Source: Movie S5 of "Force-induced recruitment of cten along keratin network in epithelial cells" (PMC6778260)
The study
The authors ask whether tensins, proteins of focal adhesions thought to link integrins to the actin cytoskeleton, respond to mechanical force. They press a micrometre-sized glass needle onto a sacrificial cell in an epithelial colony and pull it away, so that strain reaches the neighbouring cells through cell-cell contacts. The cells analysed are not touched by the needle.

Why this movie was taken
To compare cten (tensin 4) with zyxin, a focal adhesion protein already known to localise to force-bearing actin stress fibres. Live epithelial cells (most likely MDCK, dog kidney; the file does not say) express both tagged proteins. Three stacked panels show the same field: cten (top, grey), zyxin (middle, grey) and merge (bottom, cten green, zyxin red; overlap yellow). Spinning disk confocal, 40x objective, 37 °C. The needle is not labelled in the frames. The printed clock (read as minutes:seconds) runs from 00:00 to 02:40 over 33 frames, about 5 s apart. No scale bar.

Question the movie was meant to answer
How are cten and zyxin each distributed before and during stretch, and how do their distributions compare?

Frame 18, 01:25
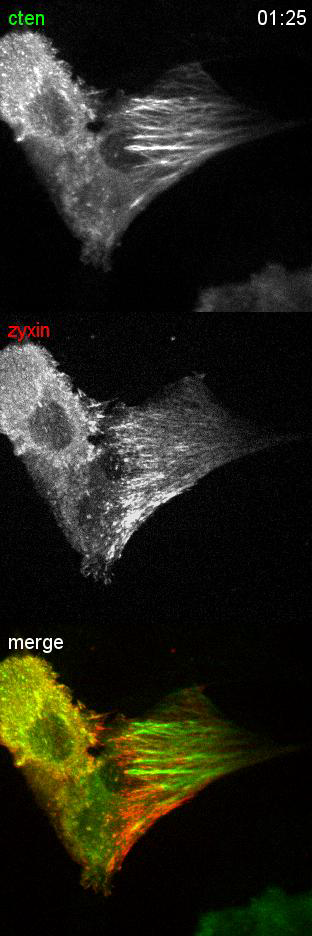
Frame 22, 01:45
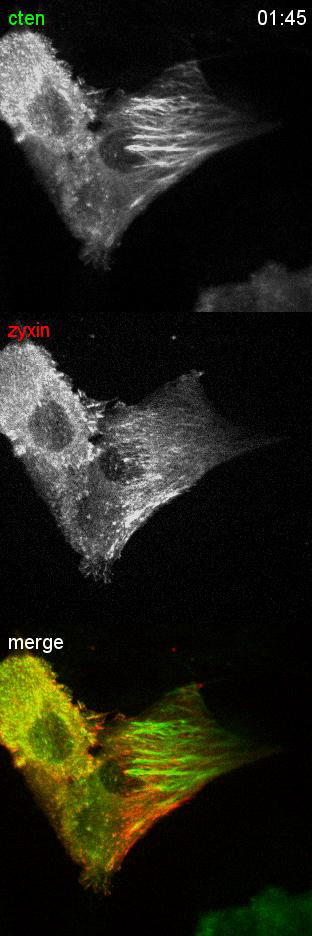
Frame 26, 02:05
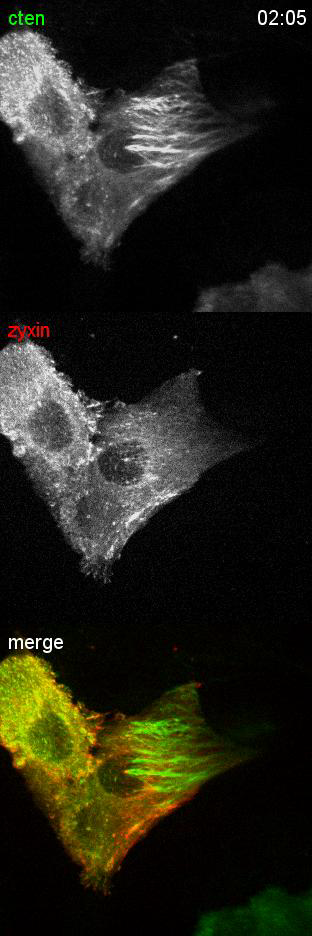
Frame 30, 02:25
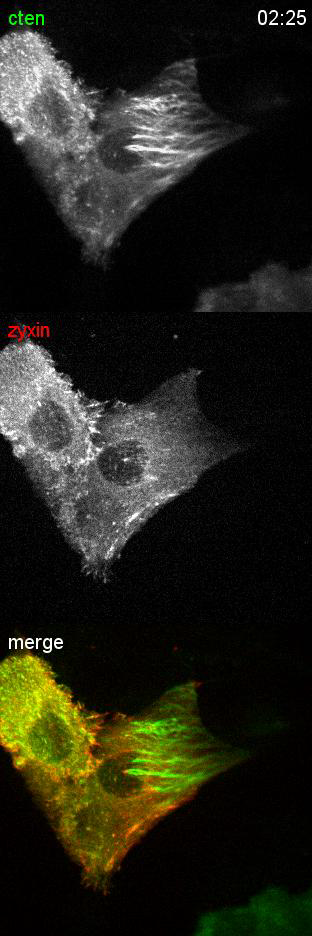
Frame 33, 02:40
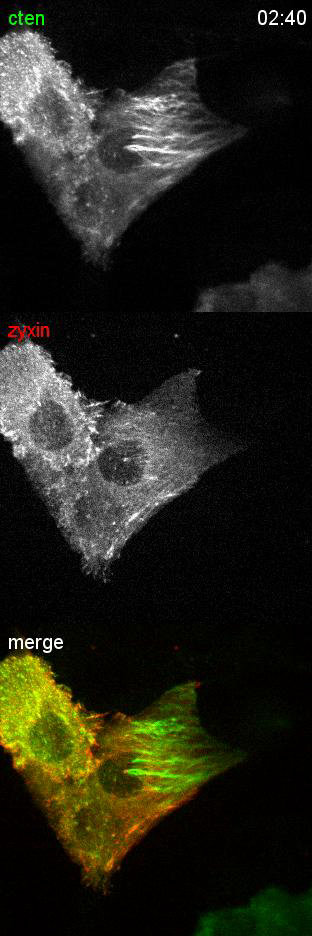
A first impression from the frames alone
Cten stays on lines that have become wavy, while zyxin leaves within seconds of the tip's backward steps. Seen: as the tip retracts from about 01:40, zyxin streaks in the sheet break up and become nearly diffuse. The upper cten lines turn wavy and mesh-like but stay bright, and the lowest bar by the nucleus stays straight and bright. Both straight and wavy lines keep cten, so retention does not track straightness. Inference: if waviness means slack, cten is not a moment-to-moment tension reporter like zyxin. It may be a slow-release mark of earlier strain, or may sit on keratin that keeps its protein when slack. The unchanged neighbour argues against bleaching.

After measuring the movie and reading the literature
Cten outlasts zyxin when a stretched cell recoils
In one pulled epithelial cell that partly springs back, the protein zyxin loses its streaks while cten keeps most of its fibre signal for about a minute, in line with the paper's own finding that cten leaves slackened keratin slowly.

What cannot be shown comes first. S5 is one cell, with no force readout, no keratin or actin label and no z-stack, so slack, fibre identity and cause are untested. Its frame means are constant to under 0.5%, which looks like intensity equalisation, so the steady neighbour says nothing about bleaching.

Within that limit the main sight is real. The tip steps back from frame 19-21 and recovers about 55% of its travel. In the sheet base cten keeps 73% of its stretch-induced texture raw and 91% relative to the neighbour, while zyxin ends below its pre-stretch level either way. The same holds in windows that scale with the tip, and zyxin falls more than cten in 22 of 24 tiles.

Three parts of the finding change. Zyxin does not simply leave on retraction: about half of its gain (69% normalised) is gone by frames 16-20, and the steps at frames 21 and 24 take the rest. The edge cable returns only to its starting level. Upper cten lines do become disordered while the bar stays nearly straight. Retention shows no relation to loss of straightness across tiles (p = 0.55), but the test is weak, and the top traced line lost the most cten, so the reader's 'retention does not track straightness' is neither refuted nor established.

The best account is ordinary: cten rides on keratin and comes off over minutes, zyxin rides on strained actin and goes sooner. Cten retention repeats in 3 of 3 opened movies with unloading. In S6, with actin disrupted by cytochalasin, fibres over the nucleus arch after recoil yet stay bright for tens of seconds, and about 71% of the texture gain remains a minute later, though fibres dim by the end. In S10 the ridge changes little for about a minute and then decays. In S9 both ends of a torn bundle keep cten.

The paper says this itself: cten persists on tension-free keratin, more so after longer stretch (Fig 2, S9, S10). The reader's slow-release mark is its 'structural memory'. Wavy keratin after relaxation is also known, and occurs while cells still carry overall tension, so a wavy line need not be slack. Zyxin's dependence on actin tension is established.

What is left is S5's unreported recoil phase: a same-cell contrast of zyxin and cten, n = 1, and zyxin's early fading during the pull. A focus shift of a thin zyxin layer is unlikely but not excluded, since streaks over the nucleus vanish. Low interest.

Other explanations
1. Lines keep cten because they are still loaded (about 0.3 as a contributor). For: tip 249 versus 210 before stretch; bar straight. Against as sole cause: S9 torn bundles, S10 recoil, S6 arched fibres keep cten. Needs a force readout; cannot be run.

2. Zyxin loss is a focus shift of a thin cortical layer (about 0.15). For: streaks over the nucleus vanish and a plain dark nucleus appears; no z-stack. Against: cten lines and nuclear outline stay sharp, neighbour zyxin texture 0.10-0.11 throughout, edge cable still visible.

3. Bleaching or display rescaling explains the split (about 0.05). For: equalised frame means, saturation jump at f21. Against: split present raw, normalised and in tip-scaled windows.

4. Zyxin was already adapting or dispersing (about 0.5 as a contributor). For: about half (raw) to 69% (normalised) of the gain is gone by f16-20. Against as sole cause: further drops at f21 and f24 coincide with tip steps.

5. Cten loss scales with slack (about 0.25). For: top line loses about 43% versus 9-22%; S6 fibres dim by f44. Against: no tile correlation (24 tiles, p = 0.55); top traces hop.

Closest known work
Nearest: PMC6778260 (source, opened in full): same cten retention after tension loss with kinetics, n = 28; lacks the zyxin comparison during recoil.
PMC2390850 (opened at passages): keratin bundles become wavy when stretched keratinocytes are relaxed, even under remaining overall tension; no cten or zyxin.
PMC3749209 (opened at passages): zyxin responds to actin tension and exits focal adhesions when tension is lost; cites Colombelli 2009, not opened. No keratin or cten.
PMC5477492 (opened at passages): zyxin recruited to strained stress fibres in fibroblasts; no cten.
PMC8640458 (opened at passages): nothing found on release kinetics.
PMC3767655 (abstract only): VASP and zyxin leave adhesions first after drug relaxation, tau 7-8 min; different structure, slower.
Left as new: only the same-cell, same-time contrast of zyxin and cten on recoil, in one cell.

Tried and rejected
Line tracing by dynamic programming: usable for bar and middle line, hops in the upper mesh. Frame-difference noise: invalid where motion is large (f10). Neighbour as bleaching control: rejected, frame means are equalised. Neighbour-normalised values alone: codec softening in f21-28 lowers neighbour cten texture and inflates cten retention, so raw values are given too. Raw bar peak after f21: rejected as loss measure because saturation changes. Fixed window: checked against tip-scaled windows, same direction, but these are not true material tracking. S4 and S7 as release controls: sampled frames show no clear recoil. Searches for zyxin loss on stretch release found no same-experiment paper.

